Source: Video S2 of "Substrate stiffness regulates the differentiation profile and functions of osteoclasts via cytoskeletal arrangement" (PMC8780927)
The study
The authors culture mouse osteoclast precursors on silicone (PDMS) substrates of different stiffness and ask whether stiffness affects how they form osteoclasts, the multinucleated cells that resorb bone.

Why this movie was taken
It is one of a pair of live recordings, one on stiff PDMS (1:5, about 4.05 MPa) and one on soft PDMS (1:45, about 0.1 MPa). The text gives Movie S2 as the soft substrate; no label in the frames shown confirms this. Bone marrow precursor cells from C57BL/6 mice were cultured for 7 days with M-CSF and RANKL, which drive osteoclast formation, then recorded for 24 continuous hours. Single panel, greyscale transmitted light (looks like phase contrast; the paper does not say), with no fluorescent marker described. No clock is visible and the frame interval is not given; of 351 frames only about 150 are distinct, so some repeat. Scale bar 200 µm.

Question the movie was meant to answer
How do the cells on this substrate move, change shape and interact over the recording, and do any join together or split apart?

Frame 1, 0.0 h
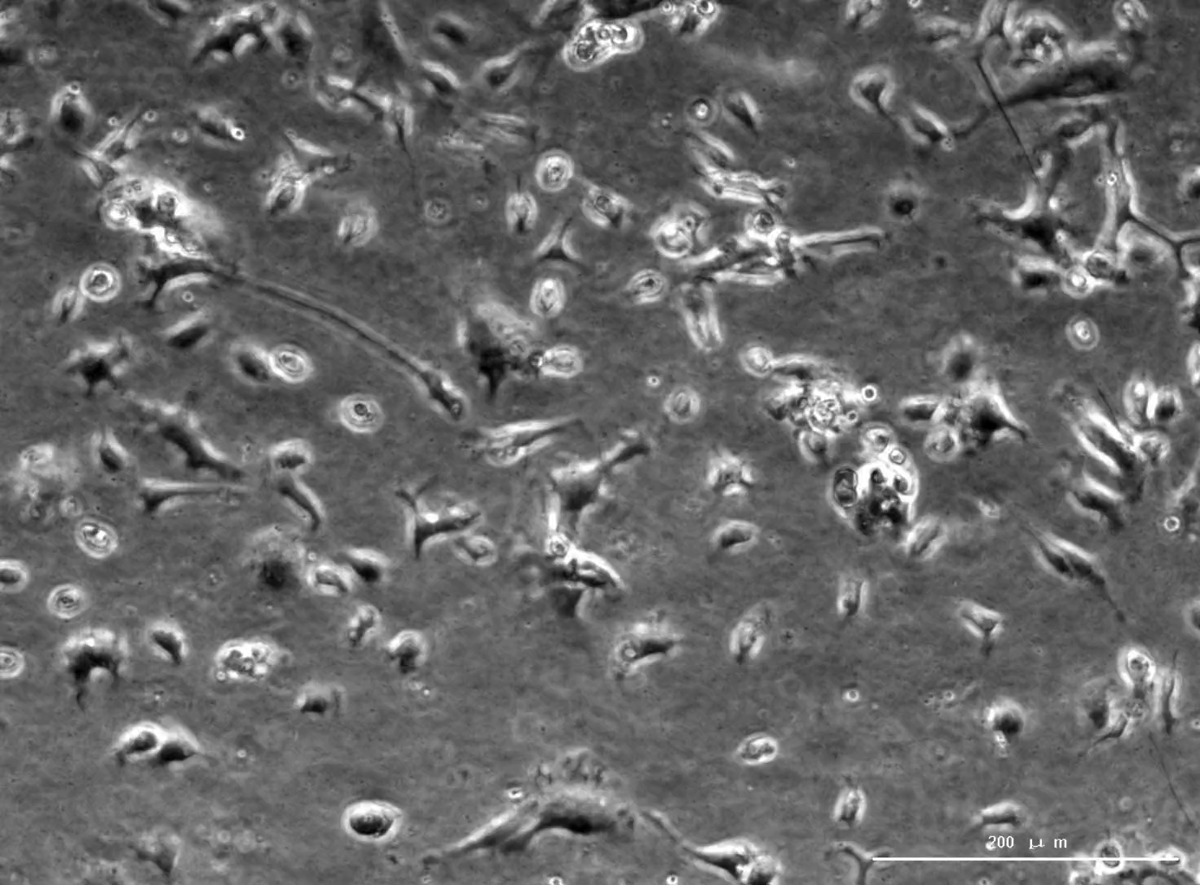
This culture is a mixed population of the macrophage lineage partway to becoming osteoclasts. M-CSF keeps the bone marrow precursors alive and dividing, while RANKL, acting through its receptor RANK and the transcription factor NFATc1, switches on the fusion and resorption programme. In other osteoclast cultures, mononuclear cells migrate, touch and merge through DC-STAMP-dependent fusion, and mature cells spread on a peripheral belt of actin-rich podosomes. Multinucleated osteoclasts can also divide again by fission. Podosomes and adhesions sense resistance from the substrate, so the experiment asks whether PDMS stiffness changes how cells move, meet, join or separate.

After seven days of induction the population is visibly uneven. Many small, rounded or short spindle-shaped cells, probably precursors or loosely attached cells, lie among branched cells and a few much larger spread ones, such as the broad cell at the lower edge, well over 100 µm across. One cell body extends a thin, curved process nearly 200 µm long with a thickened tip, which could be a migrating cell's trailing tail, an exploratory protrusion or a bridge between two bodies. Bright clusters may be cells aggregating before fusion, or dying cells and debris. Without a nuclear or membrane marker, contact cannot yet be told from fusion, and one frame shows no movement.

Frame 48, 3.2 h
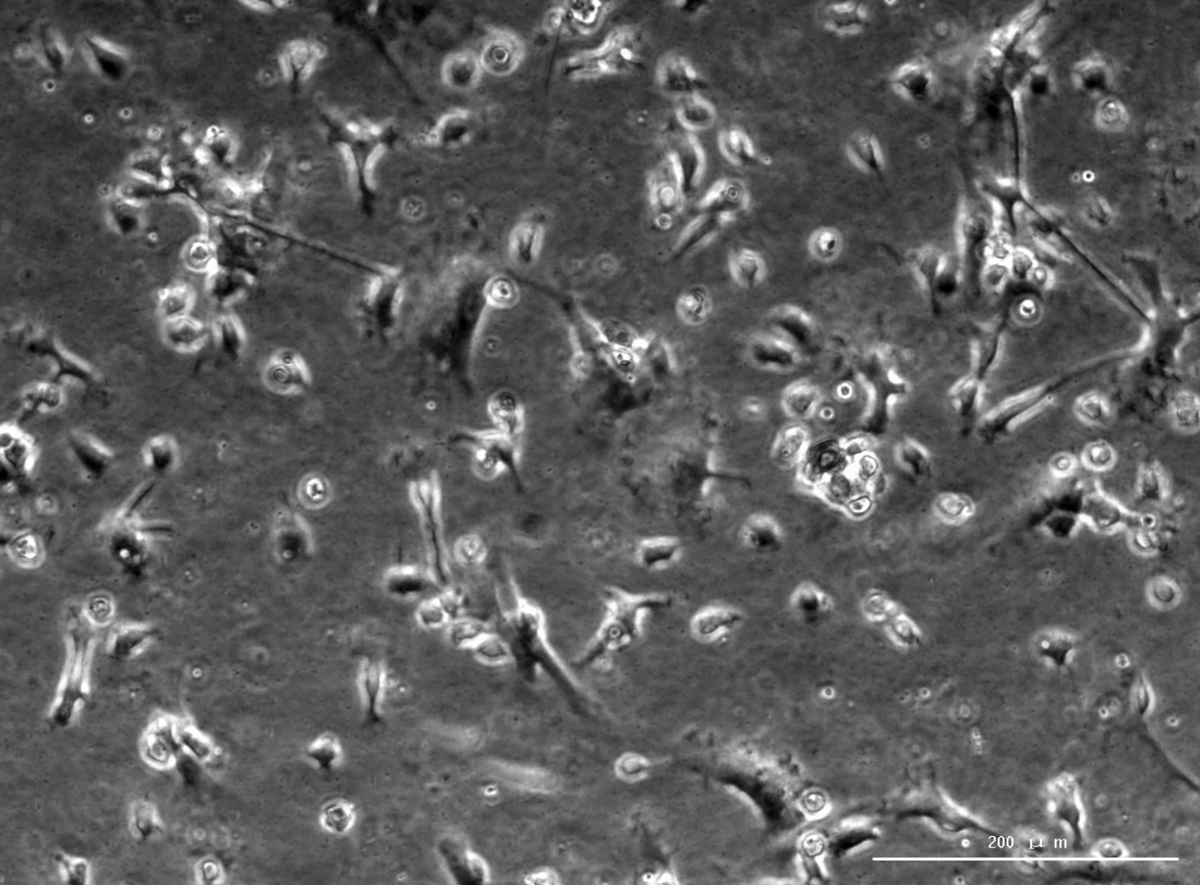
Over these three hours the cells keep making and releasing contacts, and no clear fusion or fission is visible. The long process stays rooted in its cell cluster throughout, but straightens within half an hour, and its far end swings, shortens and meets different neighbours. That makes a tether under actomyosin tension more likely than the migrating tail I suggested, though contact at its tip does not show shared cytoplasm.

Of two neighbouring aggregates, the upper is compact at 1.6 h and has mostly loosened into separate cells by 2.1 h, while the lower keeps individual cell outlines. Clustering is therefore not committing these cells to fuse, and at least part of the upper aggregate was probably living cells rather than debris.

Toward the right-hand edge, thin strands link spread bodies into a taut, angular network by 3.2 h. The broad cell at the lower edge has crawled about 130 µm, roughly 45 µm per hour, with a ruffled margin suggesting active actin protrusion.

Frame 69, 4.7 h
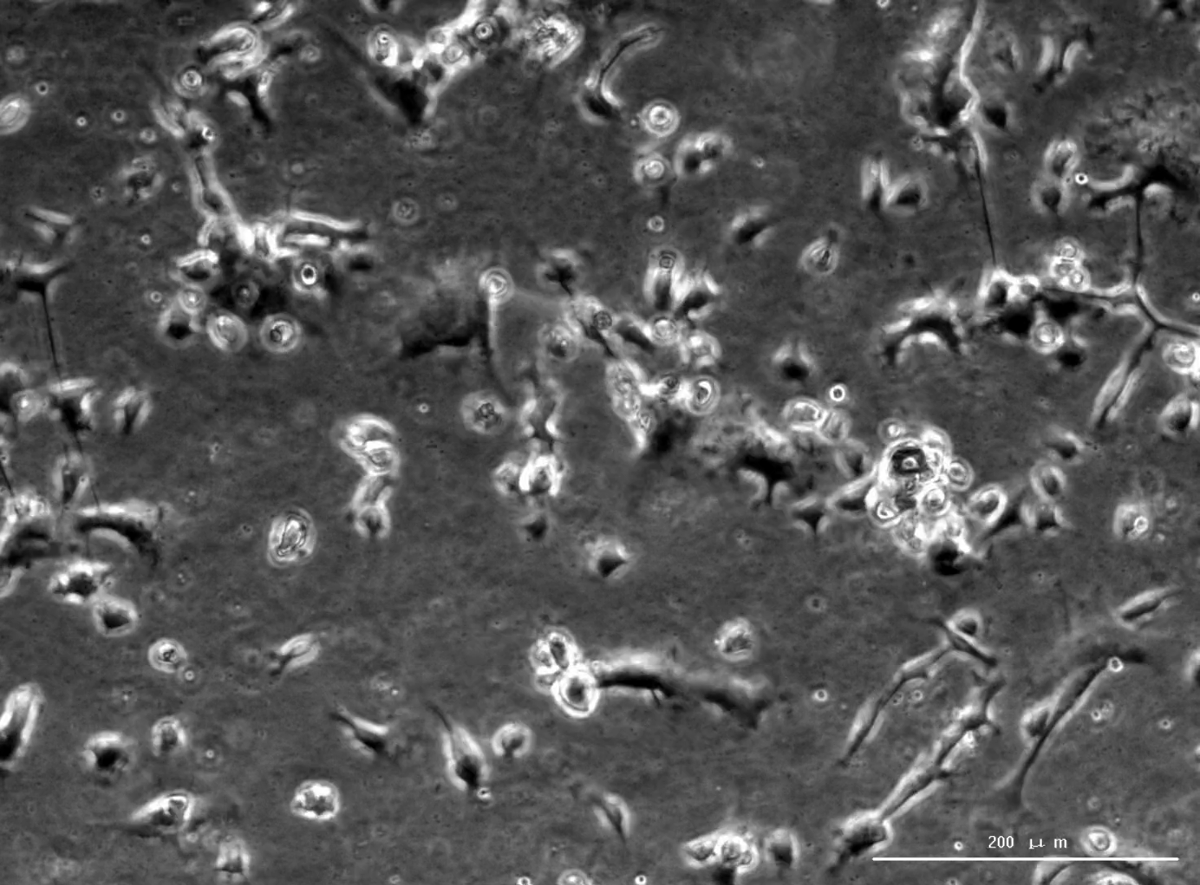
The cells are remodelling their shape and contacts faster than they join. Near the right-hand network, one apparent spread cell draws in to a compact star by 4.0 h, reaches a long arm to the neighbouring cluster by 4.4 h, then becomes a broad arch by 4.7 h. Such switching probably reflects adhesion turnover and actomyosin contraction alternating with Rac-driven protrusion.

The link from the cell above to that cluster is a thread at 3.7 h, a thick band at 4.4 h and a thread again at 4.7 h. A cell crawling along it or cytoplasm moving through it could explain this; neither is resolved. The long left-hand tether is gone by 4.0 h, so it was not a lasting bridge.

The lower compact aggregate shifts about 45 µm as a unit, mostly after 4.0 h, perhaps pulled by attached spread cells, yet keeps its internal cell outlines. The lower broad cell migrates upward and elongates against two rounded cells, whose borders remain distinct. I see no convincing fusion or fission.

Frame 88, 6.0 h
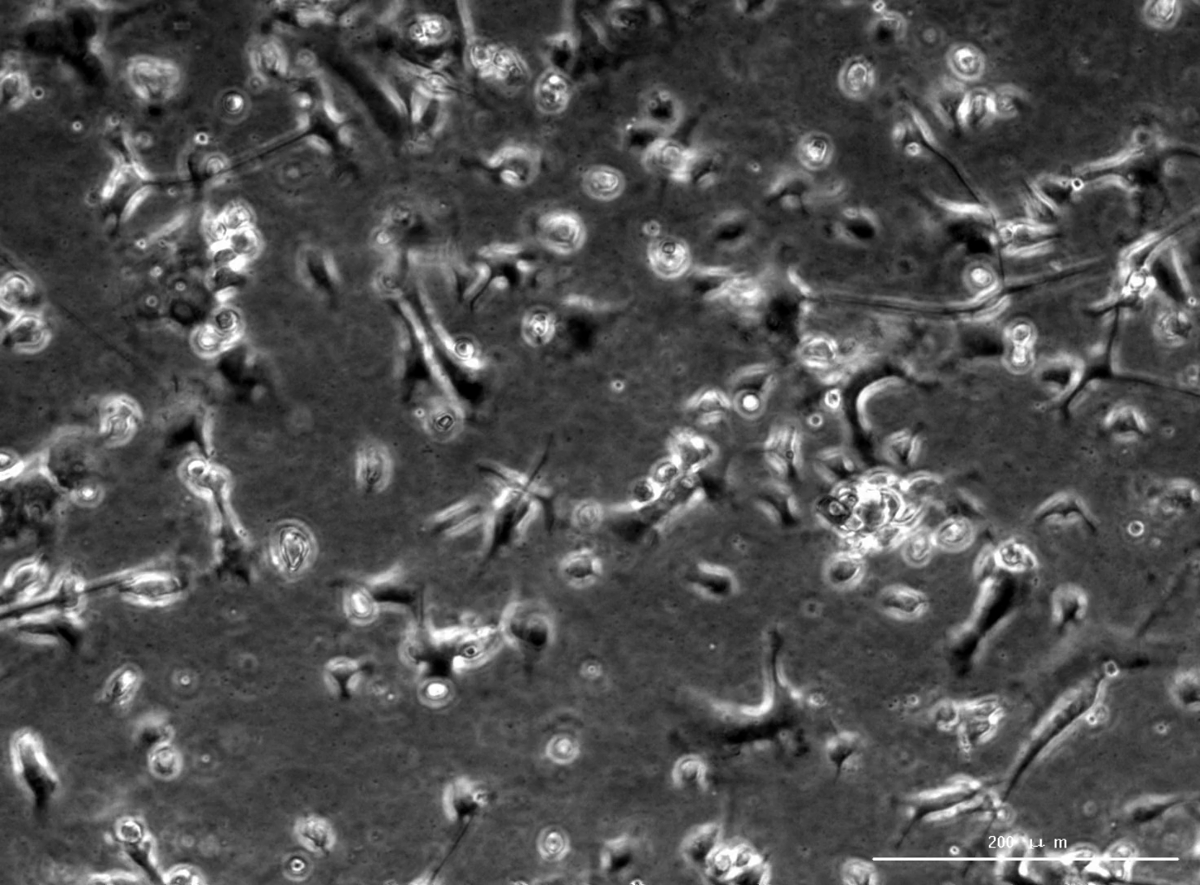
The cells keep pulling out of contacts they have already made, so touching is still not committing them to fuse. The broad cell that lay against two rounded cells has let go by 5.1 h, leaving both with their own outlines. It then contracts into a star and by 6.0 h throws out a single upright arm, having barely travelled. Losing attachment on one side while actomyosin shortens the body would explain this.

In the right-hand network, a broad arched cell at 5.3 h gives way by 5.8 h to a body trailing a taut strand to a rounded group. By 6.0 h the strand runs on to the right edge, over 250 µm. It is probably a tail drawn out as the cell crawls left, though end-to-end cells are possible.

The compact aggregate shifts about 30 µm and flattens but keeps its internal borders, while a spread cell at its underside appears to move off. A nearby spindle cell holds its place, so these are real cell movements. I see no convincing fusion or fission.

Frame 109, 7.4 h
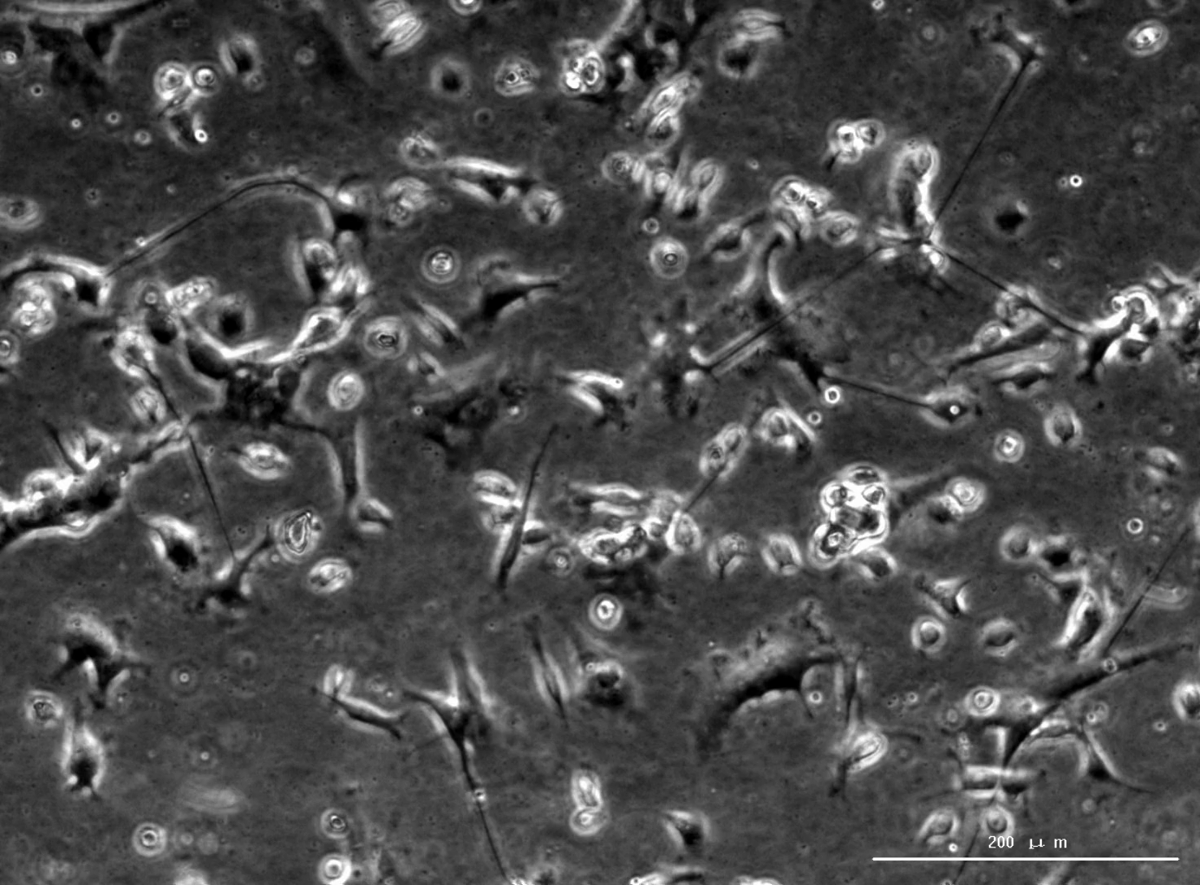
Several bodies now stay joined by long threads for an hour or more, so these are more durable links than the earlier ones. At upper left, two spread bodies remain linked throughout, the strand drawing taut by 6.7 h and bowing by 7.4 h over roughly 180 µm. Below, an elongated cell thins between its two ends to a thread by 6.7 h; its lower foot stays put while the upper end shifts away. That resembles early fission, but the thread has not parted, and two touching cells could look the same.

Between them, a dark, granular body spreads and by 7.1 h gains a broad concave margin, then long arms. Rounded cells crowd it, making this the best fusion candidate so far, though one osteoclast spreading beneath neighbours fits equally well.

In the right-hand network, straight strands from separate bodies now meet at one node, suggesting balanced pulling; this weakens my single-tail reading. The lower broad cell re-spreads into a ruffled arch, and the compact aggregate keeps its internal borders.

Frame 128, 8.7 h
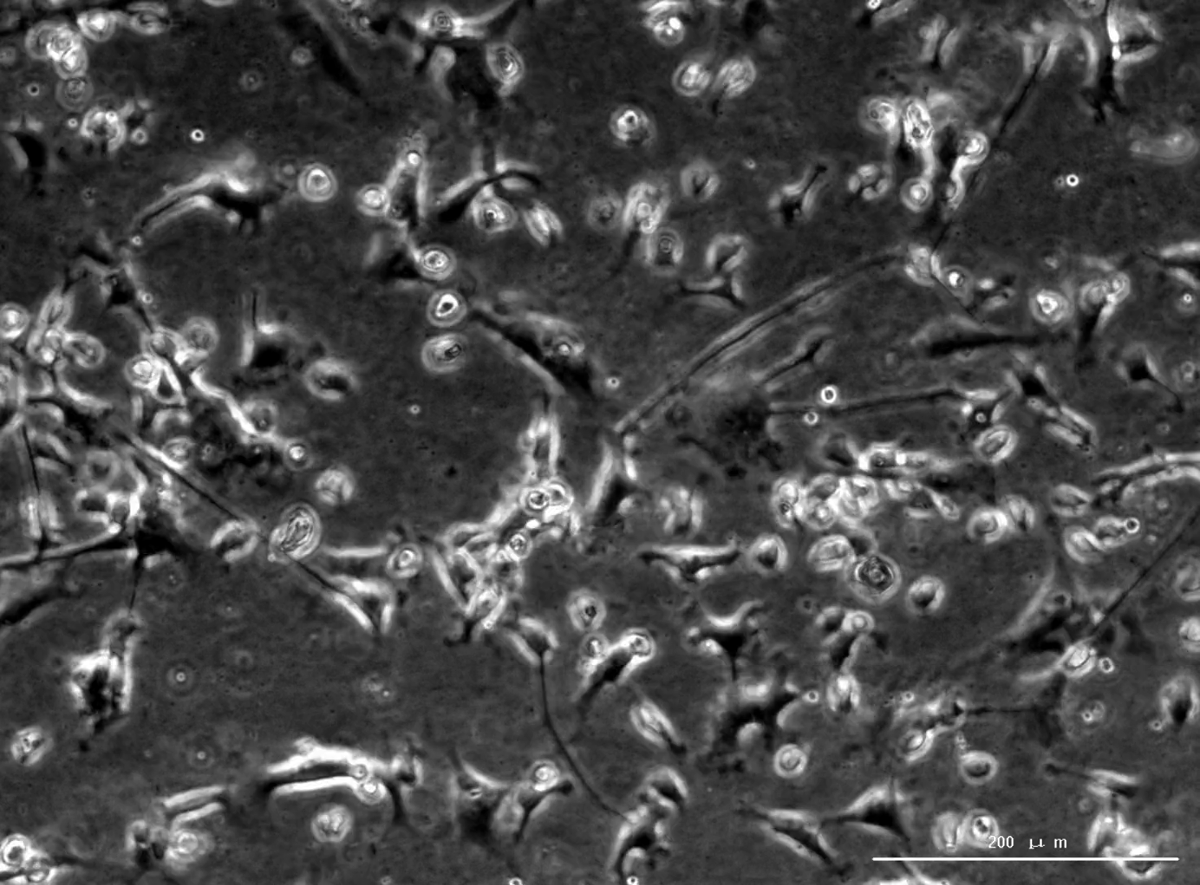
The population is shedding contacts, including ones that had looked stable. The compact aggregate, which kept its internal borders for hours, blurs out of focus by 8.1 h, as if partly lifted, and is mostly separate cells by 8.7 h, with one large textured cell about 25 µm across left among them. Rounded cells to its left pack into a new cluster at 8.1 h that is itself loosening by 8.7 h. Holding together did not end in visible fusion in either group.

The granular body, my best fusion candidate, now looks more like loss than gain. Its downward arm thickens by 7.8 h and stands apart as a spindle-shaped cell by 8.1 h. This could be fission, but a separate cell that had lain against the body would look the same, and no nuclei are resolved.

Long links have different fates. The bowed upper-left strand is gone by 7.8 h, while the thread below it lengthens from roughly 115 to 190 µm as its foot moves away, so that foot is not fixed, as I noted earlier. Such stretching suggests crawling ends pulling on a compliant tether. In the right-hand network, the node persists and one strand broadens into a ribbon, perhaps as a cell spreads along it.

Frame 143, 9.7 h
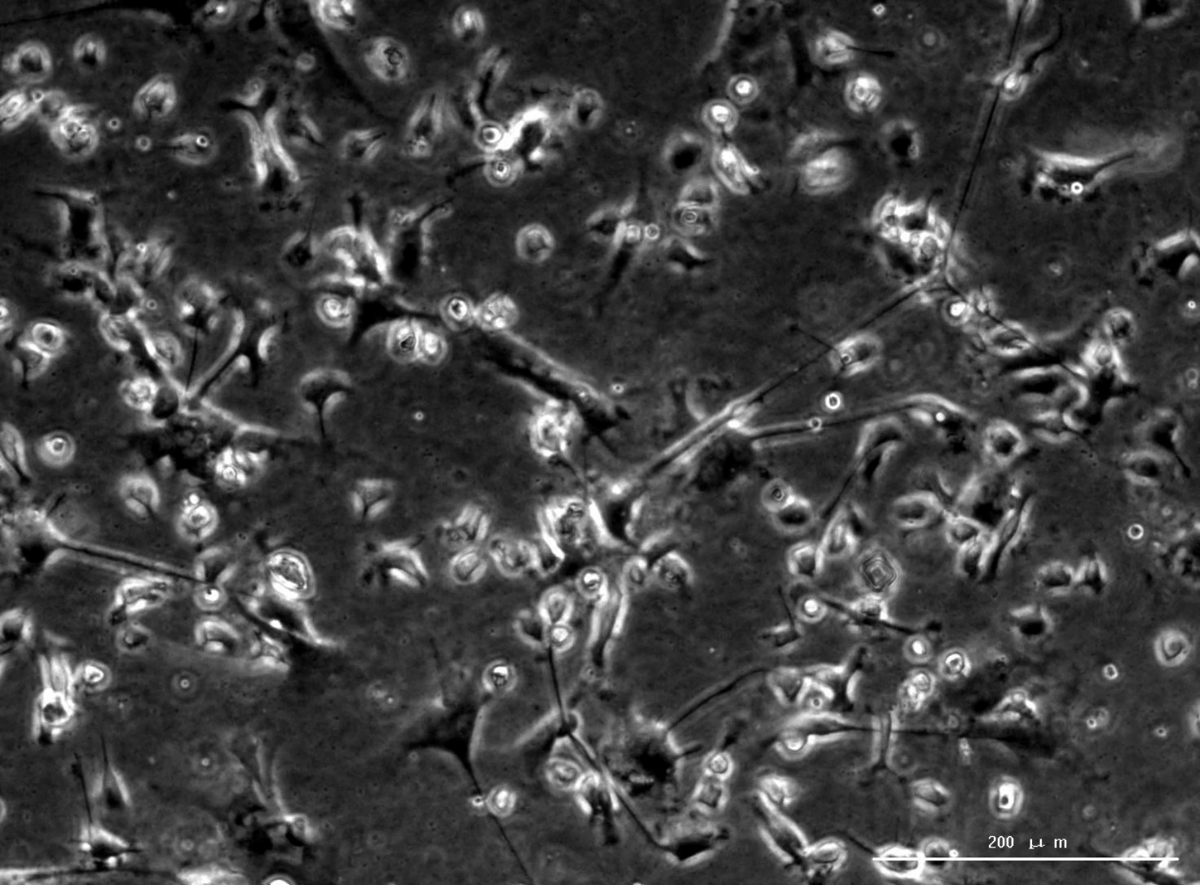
The cells keep some pulling lines for hours while rebuilding the shapes attached to them. In the right-hand network, the node holds, and the ribbon stays broad through 9.4 h. By 9.7 h its upper half is a thread and the thick part lies toward the lower end, so a cell probably drew its body down the strand and left a tether. The strand running up from the node is now thin and straight, consistent with tension.

At left, the granular body sends out a long thin arm by 9.4 h. By 9.7 h several arms converge on it, and the tail of a small fan-shaped cell meets the tip of the long arm. This is renewed contact after the apparent loss I described, but the two bodies remain distinct.

Below, a star-shaped cell linked to a neighbour by a thick band at 9.4 h stands free by 9.7 h, trailing a long thread. That could be release or fission; without visible nuclei, release after contact is simpler.

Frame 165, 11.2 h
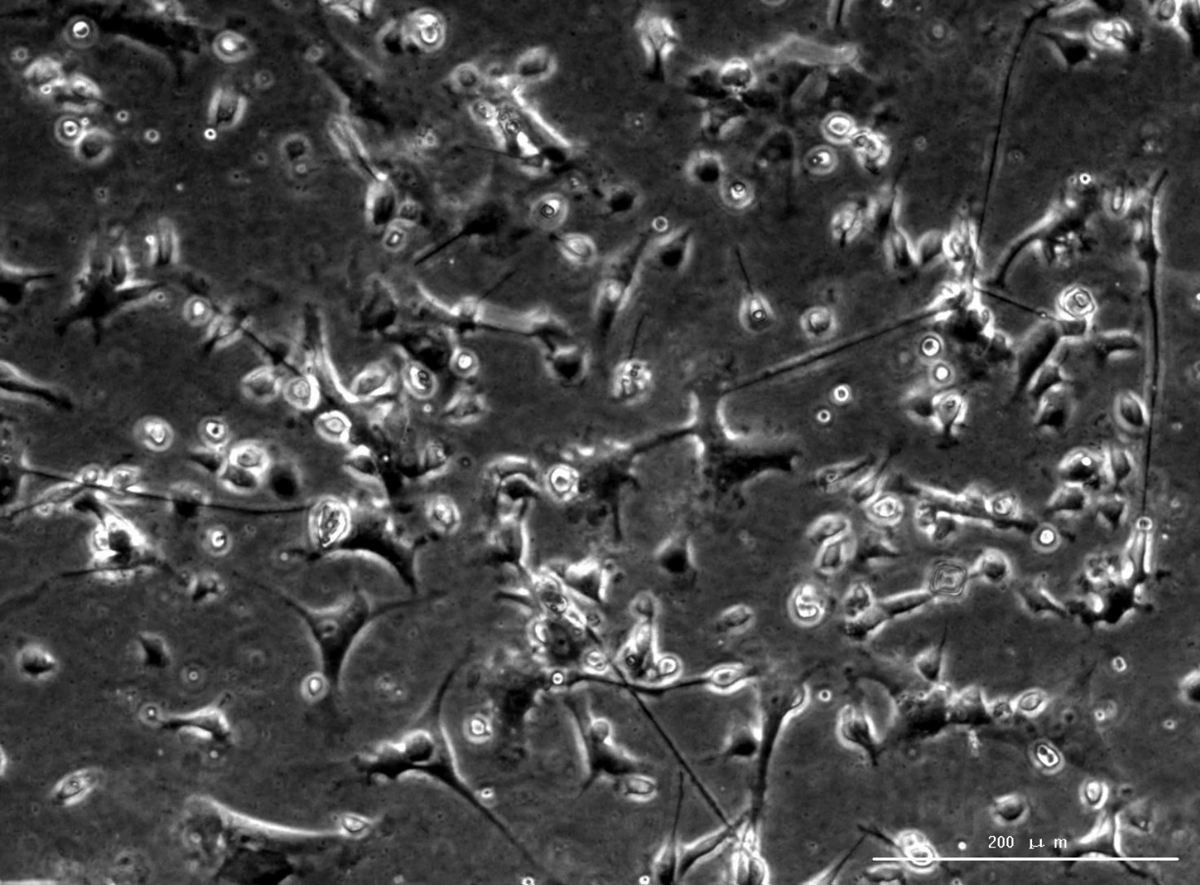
The cells are lengthening tethers and swapping their attachments, still without a clear fusion. At lower left, the link from the spread body is a band of about 100 µm at 9.7 h, and by 11.2 h it is an unbroken thread of about 200 µm. The cell at its far end meanwhile spreads a broad, concave margin, which fits anchored, contractile ends drawing out a thin process. A large rounded cell stays beside it yet keeps its outline.

In the right-hand network, the node persists while its lower connections change. Two granular bodies that hang separately from the ribbon at 10.4 h come together by 11.0 h, joined by a narrow neck with a rounded cell lying on it. By 11.2 h the neck is a bridge about 40 µm long and still unbroken. They keep two distinct outlines, so this is a join by contact at least; whether cytoplasm is shared, as in osteoclast compartments linked by thin tubes in other cultures (PMC3349023), cannot be seen.

The left granular body, if correctly tracked, crawls about 130 µm toward the centre. Its contact with the fan-shaped cell was therefore brief.

